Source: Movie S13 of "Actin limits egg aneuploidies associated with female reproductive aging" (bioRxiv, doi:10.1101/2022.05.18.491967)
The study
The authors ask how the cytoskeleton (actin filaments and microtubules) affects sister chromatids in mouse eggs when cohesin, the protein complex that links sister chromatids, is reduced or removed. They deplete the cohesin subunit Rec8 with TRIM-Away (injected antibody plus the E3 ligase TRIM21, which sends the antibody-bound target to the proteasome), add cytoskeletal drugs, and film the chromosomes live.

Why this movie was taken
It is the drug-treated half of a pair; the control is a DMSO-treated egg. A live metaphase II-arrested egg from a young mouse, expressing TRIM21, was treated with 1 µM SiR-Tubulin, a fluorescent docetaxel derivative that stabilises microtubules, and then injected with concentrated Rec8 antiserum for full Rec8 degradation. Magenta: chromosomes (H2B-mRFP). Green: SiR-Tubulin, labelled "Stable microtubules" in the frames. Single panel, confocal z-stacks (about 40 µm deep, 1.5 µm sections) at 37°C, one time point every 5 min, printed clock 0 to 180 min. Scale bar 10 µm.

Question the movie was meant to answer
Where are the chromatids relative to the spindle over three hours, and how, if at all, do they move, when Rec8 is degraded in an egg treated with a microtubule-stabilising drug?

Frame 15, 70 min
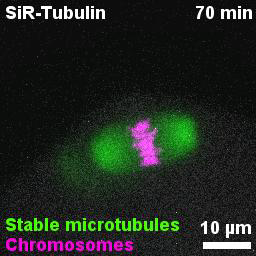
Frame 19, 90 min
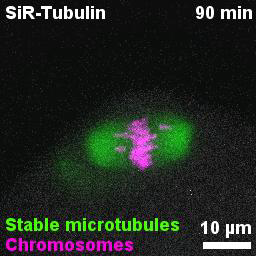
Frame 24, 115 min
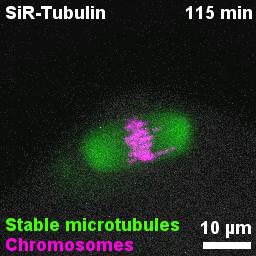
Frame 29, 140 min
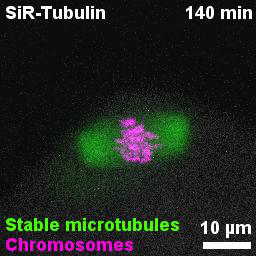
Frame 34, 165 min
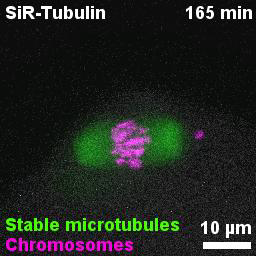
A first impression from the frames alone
Detached chromatin leaves repeatedly through the same quadrant of the spindle. In the frames, nearly all clearly detached pieces on this side lie in its cortex-facing half: 90 and 95, 115 to 130, 145, 150 and 160 min. The other half-spindle shows clear separate pieces only at 90 and 145 min. At 150 min several small pieces lie in a loose file along the same route, between plate and pole. Random loss of cohesion should release chromatids evenly toward both poles and across the spindle. One loose chromatid may be oscillating on one fibre. Alternatively, this lane may have microtubules less stabilised by the drug, or it may feel a cortical actin force. The notes describe these events one by one and do not mention the shared route.

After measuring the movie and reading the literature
Loose chromatids: no proven shared exit lane
In one mouse egg whose chromosomes have lost their glue, fully loose pieces appear more often on one side of the spindle, but there are only about seven to nine separate events, attached strands leave in other directions, and two comparable movies show no such lane.

The tests that would decide this claim, 3D tracks and chromatid identity in many eggs, cannot be run on a flat movie of one egg. The tests that can be run mostly go against a shared lane, with one borderline exception.

When the cohesin Rec8 is removed from a mouse egg, sister chromatids separate and are pulled along the spindle. Here microtubules were stabilised, so most stay in a thickened plate and a few leave. The first reader saw those on the right leaving through the cortex-facing part.

The pieces are real: of 10 detached detections in the right half-spindle, 9 are on the cortex-facing side, against two detections in the left half. Detection is not the cause: pasted spots are found 87-96% of the time in every quadrant.

As independent events the case weakens. One piece fills several frames, probably moving from 6.2 µm at 145 min to 13.9 µm at 160 min, past the pole. Automatic linking leaves 7-9 detached events, 5-6 in the favoured quadrant. Allowing for choosing the quadrant afterwards, p is 0.02-0.11 depending on the linking rule; this exception counts against my reading. But attached strands, which the description omits, leave on the interior side at 115 min and on the left at 130-135 min. With them, no setting of 27 shows a favoured quadrant (p = 0.22-1.00). Power is low, so a weak bias remains possible.

No lane appears in two of two other SiR-Tubulin movies, both with partial Rec8 loss. S16 has one brief exit, on the interior side. S17, with Cytochalasin D, sends about five of six events to one pole (p = 0.22), one lastingly beyond it and another as far as the pole, but across the half-spindle's full width. As its actin was disrupted, this speaks against cortical actin as a general cause. Controls S12 and S15 scatter both ways.

The likeliest account is a handful of separated chromatids on slow, partly reversible trips, repeatedly sampled. A locally loosened group of chromatids is the main rival. No cause was tested.

The paper shows this egg in Fig. 3f and plots scatter and speed, not direction; Figs 2 and S3 add nothing on it. The nearest known paper, its published version, describes realignment and cycling between sides. Half-spindle differences are known in meiosis I, and taxol-limited scattering in mitosis. What is left as new is a small directional count in one egg, which does not establish a lane.

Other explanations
(1) A local group of loosened chromatids, or one chromatid making repeat trips, at that part of the plate (about 22%). For: f19-21 and f24-27 emerge in the same region; fits the borderline clustering of detached pieces. Against: at 150 and 160 min at least two pieces are out at once, so one chromatid cannot explain all. Needs a kinetochore or chromosome label and faster z-stacks: cannot be run here.
(2) One-pole bias from unequal half-spindles (about 10%). For: S17 sends about 5 of 6 events to its brighter half (119 vs 104 at start, 83 vs 55 at end). Against: p = 0.22; S13 left/right p = 0.18-0.45 with halves near equal; S16's one exit goes to the slightly dimmer half (99 vs 107 at f17).
(3) Lane of less stabilised microtubules (about 4%). No SiR-Tubulin dip: right-top G 117-147, right-bottom 111-146; left-top, with few exits, is slightly dimmer at 106-141. SiR brightness is not a measure of dynamics, so the mechanism is untested.
(4) Cortical actin force (about 4%). Against: S17 is one-sided with F-actin disrupted; S16's exit is on the interior side. In S13 actin is unlabelled and unperturbed, so untested there.
(5) Missed pieces on the other side: gross display loss excluded by pasted spots; loss in depth cannot be tested.

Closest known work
Nearest: PMC9858517 (opened, passages; published version). Same experiment; reports restricted mobility, realignment to opposite sides, and, without F-actin, chromatids cycling between sides. Left as new: only the direction count in this egg, which does not establish a lane.
PMC12618256 (opened, passages): REC8 degradation in eggs, scattering as volume; no direction found.
PMC3149067 (opened, passages): uncoordinated cohesion loss in HeLa metaphase arrest, scattering inhibited by taxol; mitotic, no lane in passages.
PMC6063951 (opened, passages): in mouse meiosis I the cortex-facing half-spindle has 1.27 times the tubulin; concerns bivalents, a possible cause of pole bias.
PMC6168270 (not opened, abstract only): cohesin decay in mitosis.

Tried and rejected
Detection or display bias: pasted spots found equally well in all quadrants. SiR-Tubulin gap on the route: none. Frame-level tests rejected as repeat counts of the same pieces. By-eye linking replaced by automatic linking at nine settings: it made the detached-only result more borderline than I first reported and left strands null. Could not be run: 3D tracks, chromatid identity, more SiR-Tubulin eggs. Unlabelled spindles (S12, S15) were judged by eye only.

